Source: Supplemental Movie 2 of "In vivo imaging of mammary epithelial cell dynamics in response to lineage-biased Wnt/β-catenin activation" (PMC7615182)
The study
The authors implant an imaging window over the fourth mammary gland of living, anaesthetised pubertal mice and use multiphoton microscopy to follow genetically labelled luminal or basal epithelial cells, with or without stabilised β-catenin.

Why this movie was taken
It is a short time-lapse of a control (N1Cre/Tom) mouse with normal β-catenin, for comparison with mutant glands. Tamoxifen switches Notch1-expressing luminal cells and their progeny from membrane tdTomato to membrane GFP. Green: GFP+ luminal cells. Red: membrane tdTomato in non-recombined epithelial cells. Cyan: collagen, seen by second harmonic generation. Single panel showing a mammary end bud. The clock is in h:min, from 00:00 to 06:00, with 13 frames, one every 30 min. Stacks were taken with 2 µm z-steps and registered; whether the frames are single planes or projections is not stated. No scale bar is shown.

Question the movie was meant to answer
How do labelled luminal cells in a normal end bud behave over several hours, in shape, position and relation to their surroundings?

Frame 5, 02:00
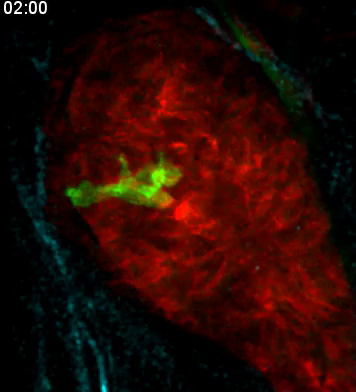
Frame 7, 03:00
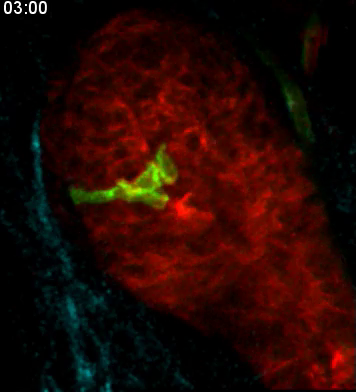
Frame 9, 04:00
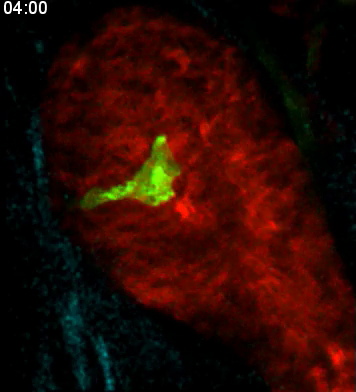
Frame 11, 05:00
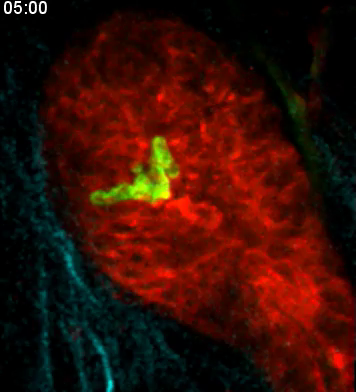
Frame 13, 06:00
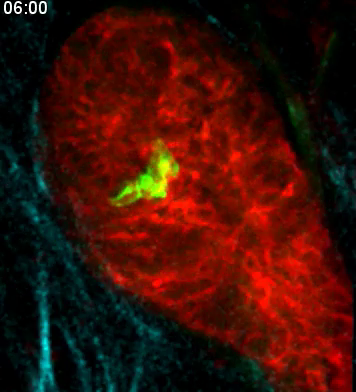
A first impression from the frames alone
A labelled luminal cell appears to give up its contact with the bud's edge and swing inward relative to its neighbours. Seen: the arm reaches or nearly reaches the bud's edge through 04:00, ends inside the tdTomato border from 04:30, and is shorter at 05:30 and 06:00. Its angle also changes: it lies roughly parallel to the tdTomato streaks just neckward at 04:30, but points obliquely across them by 06:00. The streaks do not turn with it. Inference: a rigid tilt of the whole bud would turn both together, so this favours local cell movement, such as peripheral detachment or inward intercalation. If the outer end had touched the cap/basal layer or basement membrane, this would be a luminal cell leaving that niche. A change of plane could still shorten the arm.

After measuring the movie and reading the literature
A labelled luminal cell withdraws its outer arm
In one living mouse mammary bud, a labelled inner-layer cell (or small group of cells) has a long arm reaching the bud's edge in the image, and over about three hours the visible arm shortens while the edge and neighbouring tissue stay almost still.

Luminal cells in a pubertal end bud lie in several layers, and some send a long process to the basal edge. The first reader saw one such arm lose the edge and swing inward. Two decisive tests cannot be run here: true length in 3D (no z data) and contact with the basal layer (no marker).

Within the image the shortening is real, for one arm in one control movie. From 03:00 to 06:00 the tip moves from x=70 to x=108, at thresholds agreeing within 3 px, while the outermost tdTomato edge stays at 62-66 px. The inner end stays at x=178-181 and the bright red neighbour moves 2 px or less per step. Bleaching, drift and rigid tilt of the bud do not explain this. With stricter edge levels the edge jumps, yet the gap still grows by over 30 px overall.

Three corrections follow. The tip recedes from 03:30, before the stated 04:30. The 05:00 frame repeats the 04:30 acquisition (background noise correlation 0.44-0.60, against 0.02-0.07 for other pairs). And the swing is weaker than it looked: neckward streaks stay within -4 to +7 degrees, but the arm's base was already oblique, and in a fixed window its slope is 10-18 degrees in frames 6-9 and 11 at 05:30 at the stricter threshold; later steepening is mostly the upper outline of a broad stump.

The best reading is retraction of a process with the body left in place. Whole-cell detachment is not shown, because the inner end does not advance. The main rival, an arm leaving the imaged slab, stays open: the outer arm is faint in frames 2-4 and 6-9, the bud section enlarges, and the late tip is not sharper. Against it, the remaining end is bright and blunt by eye.

Movie S3, from beta-catenin-mutant tissue, makes retraction credible in these cells. Of two edge-reaching processes, one withdraws from x=45-48 to beyond 80 while the edge stays at 46-53; its neighbour keeps its foot at the edge. Together, 2 of 3 followed processes shorten. No second control movie could test this.

The paper already says these cells 'intermittently, but regularly' extend protrusions to the basal layer and shows them at hour-to-day spacing. Withdrawal is the implied, undescribed half. End-bud cells are known to be highly motile, and organoid luminal cells make basally directed protrusions. What remains is a modest hour-scale example of known behaviour; cause, niche exit and fate are untested.

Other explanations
1. Change of plane or local tilt cutting or foreshortening the arm, about 30%. For: the items listed as against the best reading; texture and SHG vary between frames. Against: the tip recedes in all five steps between the six independent images of frames 7-13; the remaining end is bright and blunt by eye in frames 10, 12 and 13; inner cluster and red neighbour remain matched. Foreshortening the part beyond x=130 from about 60 to 22 px needs about 68 deg of tilt not shared by the neckward streaks (inference). Not excluded.
2. Whole-bud tilt or registration error, below 5%: edge and late streak angle are stable while the tip moves.
3. Bleaching or display threshold, below 2% for frames 7-13: green gets brighter and thresholds agree. Threshold does matter for frames 1-4 and 6.
4. Whole-cell detachment with inward intercalation, below 10%: the inner end does not advance.
5. Retraction as a prelude to division or death: not testable here. The S3 cell becomes compact and persists to the last frame.

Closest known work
Nearest: PMC7615182 (source; passages, figures, supplement legends opened). Same cells and bud type; reports intermittent extension to the basal layer. Left as new: one image-plane withdrawal resolved over hours in a control bud, plus one in mutant tissue.
PMC8217050 (Messal 2021; passages read): TEB intravital time-lapse over 8 h; cells 'extremely motile and continuously exchange position'. Passages read do not describe a process losing the edge.
PMC12746711 (2025; passages read): organoid luminal cells make basally directed protrusions; describes Neumann 2018, where inner cells are captured in the boundary layer. Here a process appears to leave the edge, in vivo.
PMC4331521 (Notch1 tracing; passages read): same lineage; the search words found no protrusion passage.
PMC10112963: listing only. Lafkas 2013 and Ewald 2012: the ids tried were not in the open collection, not read.

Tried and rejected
Relative green thresholds: unstable in frames 1-6 because of the dim distal arm; replaced by absolute ones, which still disagree in frames 1-4 and 6. An edge mask including green was rejected because the arm itself defines the edge. Red edge at 35-50% is erratic (dim outer rim); 20% preferred, all reported. Patch matching gave no clear peak on the headward flank and next to the arm in some steps, though it finds the duplicated pair at 0.92-0.98. Tip sharpness did not support a sharper true end and leans the other way. S3 lower-cell segmentation drops out in frames 4, 5, 9 and 12. No scale bar, so no micrometres.

